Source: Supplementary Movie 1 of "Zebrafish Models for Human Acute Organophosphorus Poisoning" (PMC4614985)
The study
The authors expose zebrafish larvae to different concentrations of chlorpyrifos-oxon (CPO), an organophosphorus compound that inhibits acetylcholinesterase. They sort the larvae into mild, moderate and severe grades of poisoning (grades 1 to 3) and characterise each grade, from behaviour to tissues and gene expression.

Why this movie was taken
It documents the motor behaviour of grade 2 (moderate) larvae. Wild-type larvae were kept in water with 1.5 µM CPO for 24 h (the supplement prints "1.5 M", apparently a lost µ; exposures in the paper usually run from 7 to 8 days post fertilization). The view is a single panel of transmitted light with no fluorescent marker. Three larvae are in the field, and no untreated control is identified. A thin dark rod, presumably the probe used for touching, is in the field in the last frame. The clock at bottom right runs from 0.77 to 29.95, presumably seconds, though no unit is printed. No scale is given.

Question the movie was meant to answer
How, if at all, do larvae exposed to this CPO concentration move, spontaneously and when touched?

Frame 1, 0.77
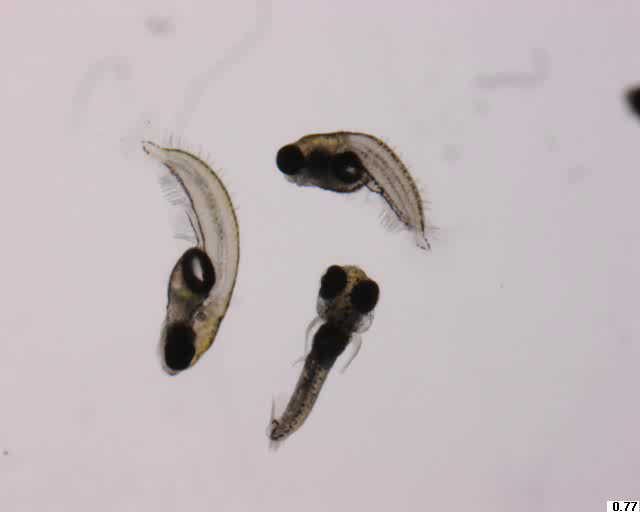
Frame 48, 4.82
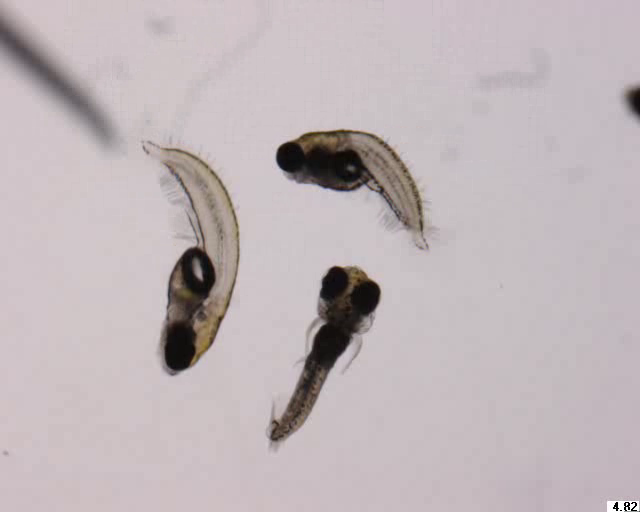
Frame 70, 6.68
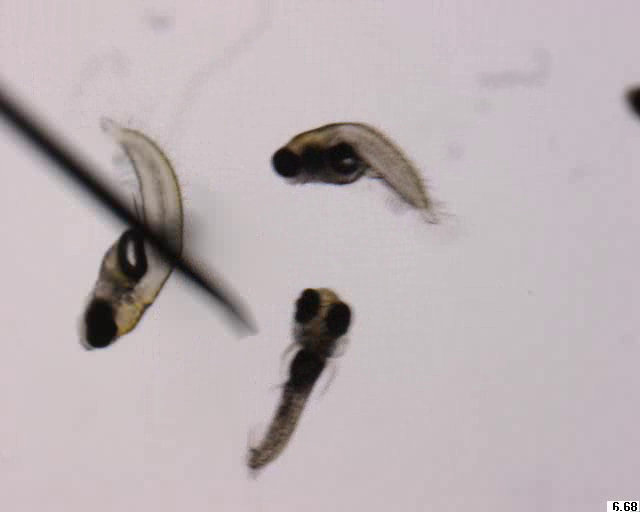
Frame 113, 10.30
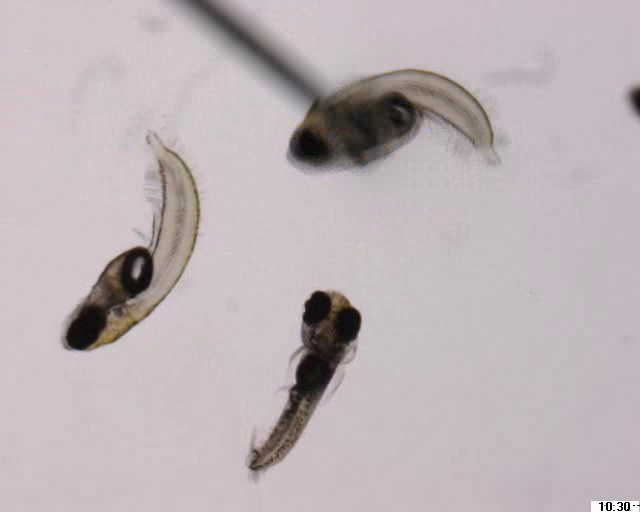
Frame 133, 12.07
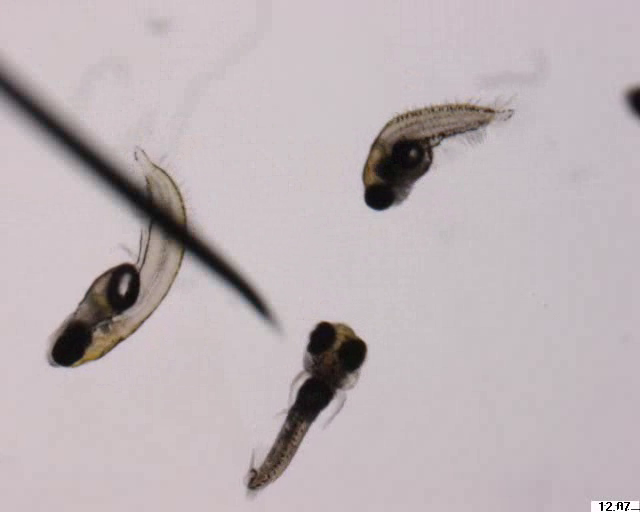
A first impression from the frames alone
Bristle-like strands stand where a continuous median fin fold is expected. Seen: spaced strands project from the dorsal and ventral margins, with a tuft of parallel strands on the ventral tail of the left larva. They keep their place on the body as it moves (for example frames 1, 99, 227 and 325), so they are not loose debris, and no clear membrane is visible between them. Inference: the fin epithelium may have shrunk or eroded around fin rays or actinotrichia, which would reduce thrust independently of nerve or muscle failure. Attached microbial filaments, or an intact but transparent fold, remain possible.

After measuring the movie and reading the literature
Fin bristles are folds the authors already marked
The bristles on the backs and bellies of these poisoned fish larvae are real and attached, and the source paper already marks the same structures as folds of the larval fin edge; that they are pleats caused by the shortened trunk is likely but untested.

What cannot be settled comes first: no stain, section or high-magnification view of the fin exists in these files, so whether membrane spans the strands, and what caused them, is untested.

A zebrafish larva of about eight days wears a nearly transparent median fin fold around trunk and tail. The first reader saw bristles there and suggested that the fin skin had eroded around its supports.

The bristles are real. Separate strands are resolved in both side-view larvae; the third, seen from above, shows only a blurred tail tuft. Across the left ventral tuft the high-pass signal is 6.75 grey levels with five peaks, against 0.03 and 0.14 with none in background. The pattern moves with the body: it returns above the shifted null in 7 of 8 frames for the left larva (r 0.50-0.78) and 4 of 5 for the upper (r 0.57-0.64); both failures were mis-registered. The lower larva's evidence is weak because its null is high. Movie 2's single larva has strands too, although its correlation drops to 0.38 and 0.28 when the view changes.

Erosion is not supported. The movie cannot show missing membrane, and the control's fin is nearly invisible even in the paper's photograph. The authors have already named the structures: Supplementary Fig. S3A marks them in three of three grade 2 larvae as folding of the apical ectodermal ridge. Fig. 1B shows them in its grade 2 larva and not in its single control, grade 1 or grade 3 larva.

My inference is mechanical. Muscle hypercontracture shortens the grade 2 trunk by 56% according to the text; the plotted bar reads nearer 61%, while grade 3 keeps about 85% of its length. A sheet attached to a body losing half its length should pleat across the axis, as the strands run. Grade 3, more severe yet longer, keeps a continuous fold. In three larvae returned to clean water, strands become sparse or unresolved as the trunk lengthens.

Against this, strands persist at 24 h of recovery in partly lengthened larvae, some dorsal strands look spine-like, and regrowth could imitate unfolding. Pleats stiffened by actinotrichia, or limited epithelial loss, remain possible.

Nearest in print is the source paper itself. Fin-fold folding in nrg2a mutants is a different, developmental defect. Searches found nothing on fin pleating by muscle shortening. The sighting was right, its favoured cause is not supported, and the structure is already reported.

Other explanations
1) Erosion or shrinkage of fin epithelium leaving bare rays or actinotrichia (first reader), alone or mixed with pleating: about 15%. For: spine-like dorsal strands, no membrane visible, slow recovery. Against: 1 of 1 grade 3 larva, the more severe grade, keeps a continuous fold; strands diminish over 24-72 h, though regrowth could mimic this; authors call it folding. Bony median rays are not expected at 8 dpf and actinotrichia are fine fibrils (established knowledge). Test needed: membrane and collagen stain; not possible here.
2) Attached microbial filaments, about 2%. Against: dorsal and ventral midline and tail only, seen in both movies and in grade 2 stills. No bacterial stain exists.
3) Lateral-line cupulae or normal rays, about 2%. Against: not seen in the pictured control; median, not lateral.
4) Debris or compression artefact, under 1%. Against: 11 of 11 correctly registered side-view frames beat the null, and independent stills show the same.

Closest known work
PMC4614985 (source, opened) is the nearest: same structures, same grade, named folding; the passages read do not state the cause. Left as new: only attachment measured in the movie and the explicit link to shortening, which is inference.
PMC4882348 (opened by keyword): same model, moderate phenotype described as axial hypercontracture; no fin description returned.
PMC4482254 (opened by keyword): serpentine folding of the fin-fold dermal space in nrg2a mutants and ErbB-inhibited embryos; a developmental epithelial defect, not muscle shortening.
PMC9332153 (opened by keyword): DFP-poisoned larvae, microglia; no fin description returned.
Search only, not opened: PMC5364264, PMC7645799, PMC13120675, PMC5805328.

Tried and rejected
Automatic contour-offset count: confounded by rod, eyes, swim bladder and touching larvae. Mis-registered frames excluded: left 217, upper 266 and lower 130. Lower larva kept as weak, its null being high. Membrane absence not claimed. Spacing not converted to micrometres, as the movie has no scale. Literature searches found no direct match for fin pleating from muscle shortening.

